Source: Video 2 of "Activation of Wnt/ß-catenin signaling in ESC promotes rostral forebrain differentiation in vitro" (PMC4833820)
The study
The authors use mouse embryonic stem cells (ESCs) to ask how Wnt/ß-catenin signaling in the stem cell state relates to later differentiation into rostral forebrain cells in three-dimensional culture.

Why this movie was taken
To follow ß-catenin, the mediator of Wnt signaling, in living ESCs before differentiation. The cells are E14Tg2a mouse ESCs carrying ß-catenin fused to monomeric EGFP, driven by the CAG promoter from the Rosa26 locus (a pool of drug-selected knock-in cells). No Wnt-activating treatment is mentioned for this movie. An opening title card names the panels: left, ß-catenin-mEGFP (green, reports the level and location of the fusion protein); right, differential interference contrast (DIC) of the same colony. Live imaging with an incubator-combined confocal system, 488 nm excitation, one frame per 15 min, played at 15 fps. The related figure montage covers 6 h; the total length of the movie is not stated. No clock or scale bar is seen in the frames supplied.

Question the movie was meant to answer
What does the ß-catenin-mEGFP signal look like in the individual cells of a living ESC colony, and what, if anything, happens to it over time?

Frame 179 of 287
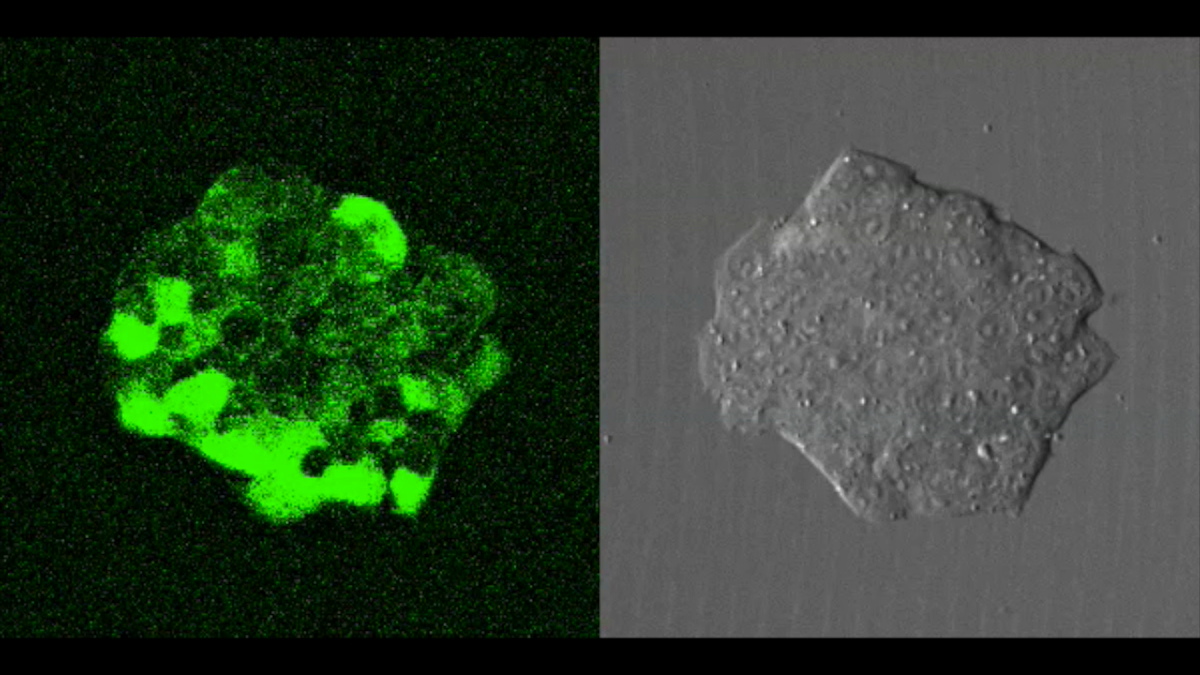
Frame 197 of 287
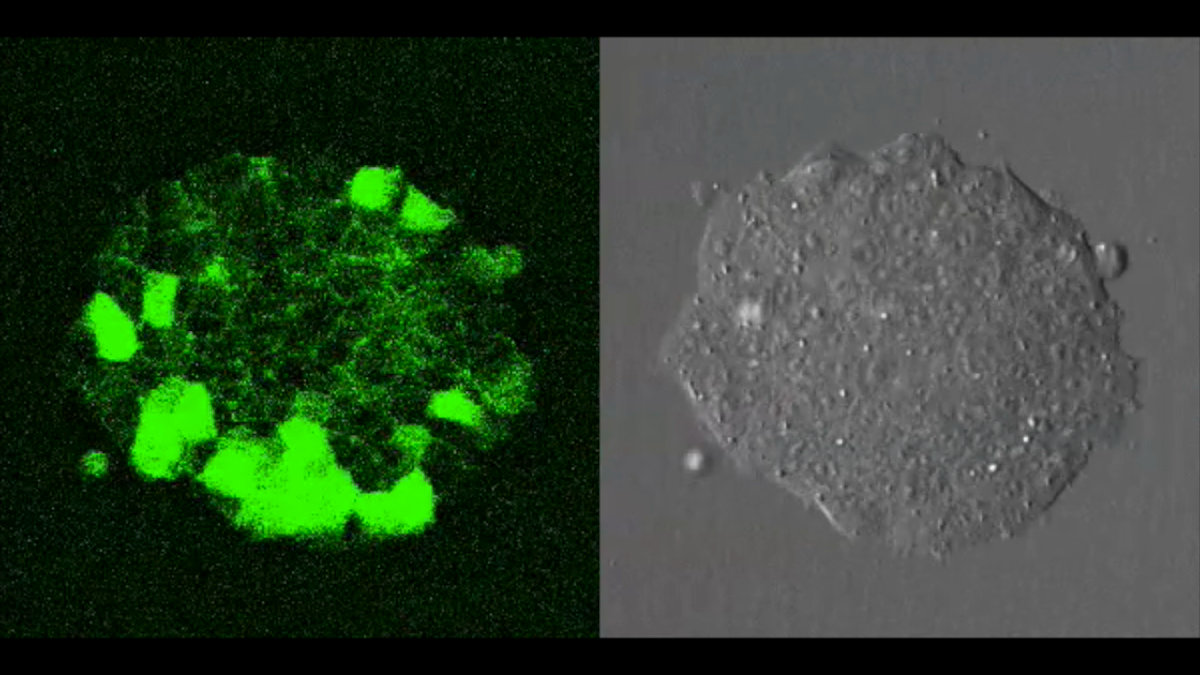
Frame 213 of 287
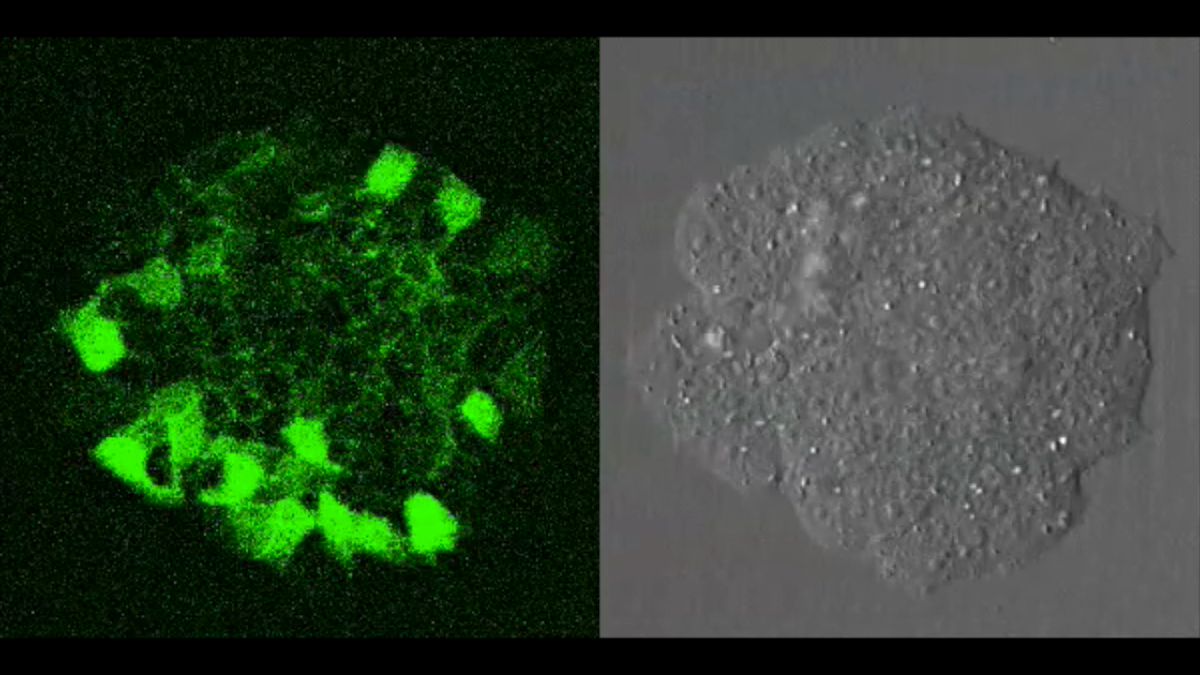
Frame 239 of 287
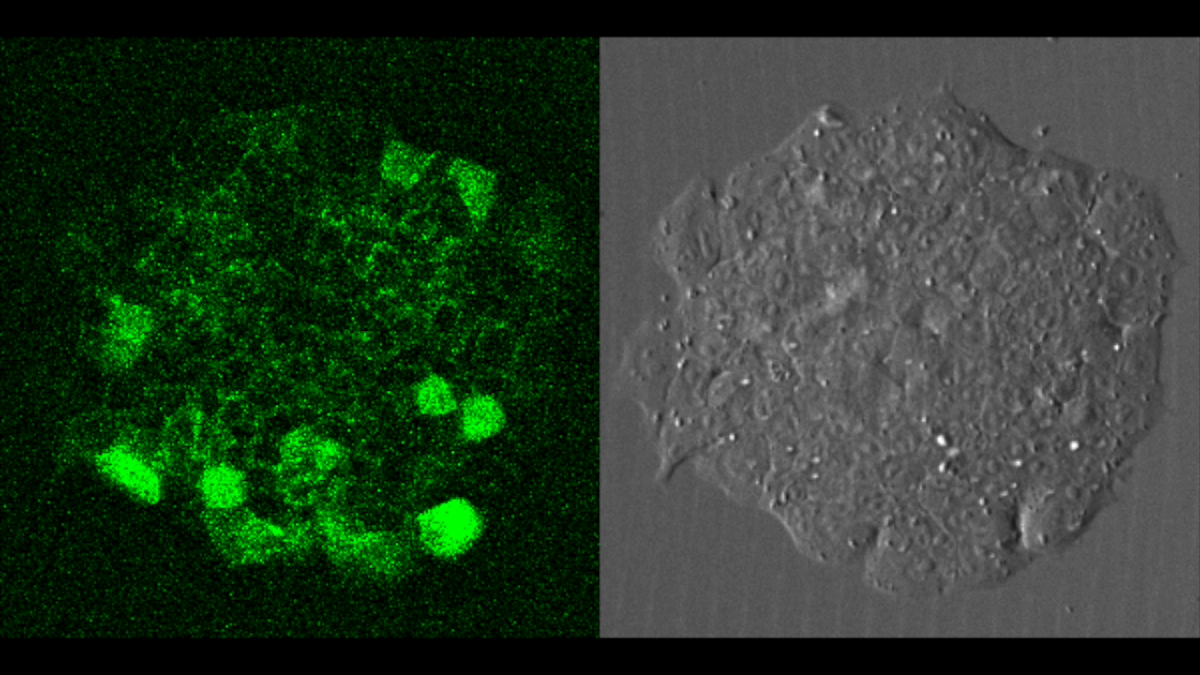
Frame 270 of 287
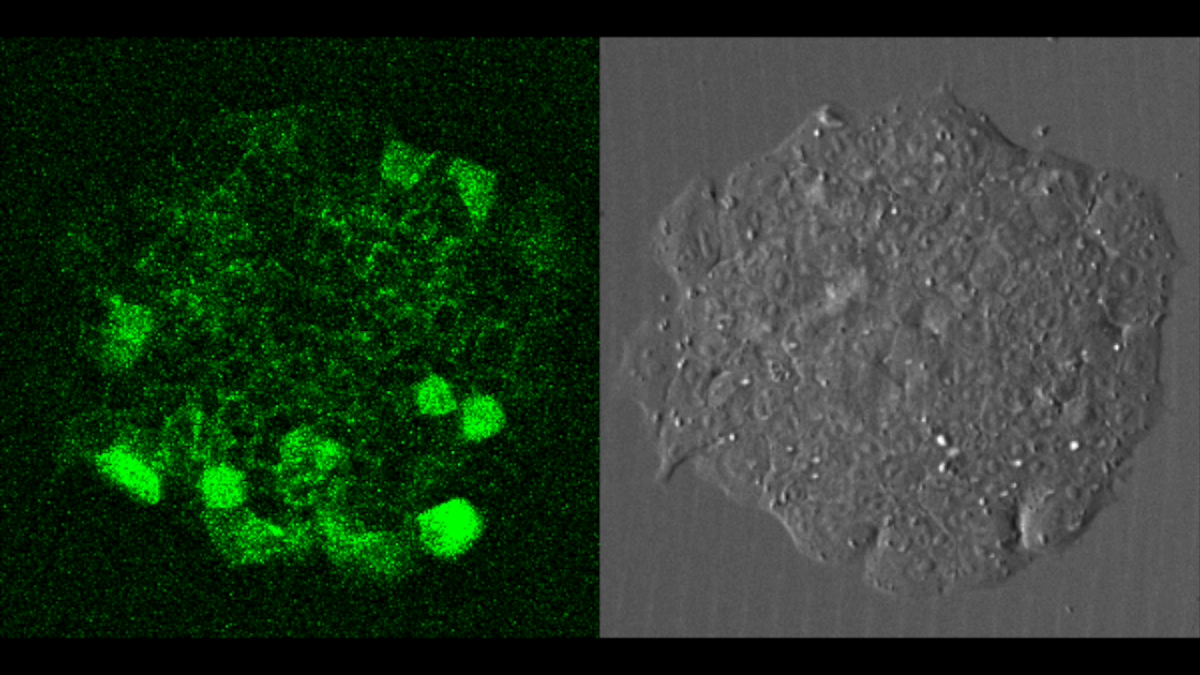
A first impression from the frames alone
A dim cell brightens while the rest of the colony fades. Seen: the cell is a weak patch at frame 219, clearer at 224, and compact and bright by 230, similar in size and strength to its bright neighbour, while most other bright cells dim. Notes estimate more than a doubling within about 1.5 h. Uniform bleaching cannot produce a rise. Inference: ß-catenin may be stabilised in this one cell (reduced destruction-complex activity), or released from junctions as the cell compacts. Its position against a bright cell raises the possibility of a local cue. Rounding, entry into the focal plane or a burst of CAG output would look similar. It is a single case, and part of the change spans a switch in picture encoding.

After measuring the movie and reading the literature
One dim stem cell brightens as others fade
In one mouse stem cell colony whose glowing β-catenin is mostly fading, one of nine tracked cells at least doubles its brightness in about 75 minutes, an event the paper already marks with an arrowhead; whether the cell made more protein or moved into the imaged plane cannot be told.

The decisive tests cannot be run: this is one optical plane, with no volume marker, nuclear marker or Wnt reporter, and the paper has no second time-lapse. The cause of the brightening is therefore open.

What is seen is solid but small. In this colony one of nine tracked cells brightens between frames 217 and 227, five intervals or about 1.25 h. The sample was hand-chosen, so this is not a rate. Its mean goes from 84 to 169 above background, and its local-background sum rises 2.6-fold, while the other eight change by factors of 0.44 to 0.99. The first reader feared the encoding change. Frames 227 and 228 are the same time point in two encodings with nearly equal green values, so that fear is settled.

My first measurement, a half-maximum outline, suggested the cell mainly compacted: area fell by a third and the sum rose only 1.2-fold to frame 225, then stepped to 1.7-fold. A fixed mask with local background disagrees. The sum doubles by 225, and the area above a fixed threshold grows. The shrinking outline was mostly a threshold that climbs with the cell. Compaction alone is now unlikely. Two readings remain close: more fusion protein in this cell (about 50%), or the cell moving into the imaged plane (about 40%). The field as a whole does not refocus, which argues mildly against focus, but one cell can move alone, and a fixed colony shows how strongly β-catenin signal varies with depth. Disc sums can also mislead: one control changed 1.4-fold earlier in the movie without its mean brightening.

If protein did rise, stabilisation is possible, since the GSK3 inhibitor CHIR doubles the positive fraction of this line by FACS, 35.1% to 71% after 48 h. That does not show it happened here, and altered CAG output would look the same. A cue from the bright neighbour rests on one case without a position control.

The event is already in the source paper. Figure 3f, a montage of this movie, points an open triangle at this cell at +6 h, defined as signal ON. Two other cells are marked ON at +3 h; by eye they fade again by about frame 211 and do not become bright. The text reports heterogeneous dynamics and cites Marucci et al. 2014, which I could not open; a 2019 review I opened treats the theme. Only the numbers and the caution about totals are added here.

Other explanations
(1) Entry of the cell into the focal plane, about 40%. For: single plane; fixed z-scan shows strong dependence of in-plane β-catenin on depth (other colony); spreading colony. Against: gradual rise, no whole-field refocus. Not excluded: local movement in depth has not been measured.
(2) Compaction or rounding alone, with constant in-plane total, about 8%. For: half-maximum area falls by a third to 225. Against: fixed-mask total doubles by 225 and fixed-threshold area grows.
(3) Nuclear filling or mitotic rounding (overlaps the above; no separate weight). For: core/rim ratio flattens 1.37 to 1.18. Against: the core is never darker than the rim; no nuclear marker; the movie ends.
(4) Encoding, gain or splice artefact, or lateral arrival of a bright cell, about 2% together: near-identity mapping and rise before the switch; continuous patch frame to frame.
(5) Local cue from the bright neighbour: not an alternative to (1)-(4) but a cause; n = 1, no position control, untested.

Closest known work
Nearest: PMC4833820 (opened, the source): same cell and time, marked ON. What is left is only the measured size and time course and the method-dependence of the total; no new biology.
PMC6410200 (opened, passages; 2019 review): β-catenin fluctuations and heterogeneous β-catenin in mouse ESCs, citing Marucci et al. 2014. Same theme; no single-cell rise beside a bright cell in the passages seen.
Marucci et al. 2014 (Cell Rep): title and citation only, not found in search, not opened.
PMC8804270 (opened, passages): inducible β-catenin in ESCs; mentions fluctuations, no matching live event.
PMC3154917 (opened, passages): CAG at Rosa26 strongest of nine promoters in mouse ESCs; its mosaicism remark concerns CMV.
PMC5104517 (search abstract only): β-catenin, strain and cell cycle in MDCK cells.

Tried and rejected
Compaction at constant total, my first preference: rejected as the main account after fixed-mask and fixed-threshold measures. Encoding switch: rejected. Whole-field refocus: not seen up to 227; 228 is sharper (DIC 1.75) but it is the same time point re-encoded. Nuclear hole filling in: not seen. Automatic rise map: its largest hit was a moving bright cell at (460, 522), with this cell second at (432, 397), so it is not a valid riser count. Among controls, one cell (lower left-middle) also varied upward earlier, 194k at 207 to 281k at 215, with its mean slightly falling, so disc sums can change 1.4x when a cell separates from or overlaps others. The paper's other two ON cells: seen as a pair of pale discs at 197-203 that fade into diffuse patches by 211-213 and do not become bright (by eye), so they do not repeat this sustained rise. DIC gave no clear outline of the riser. Literature searches gave no neighbour-linked match.

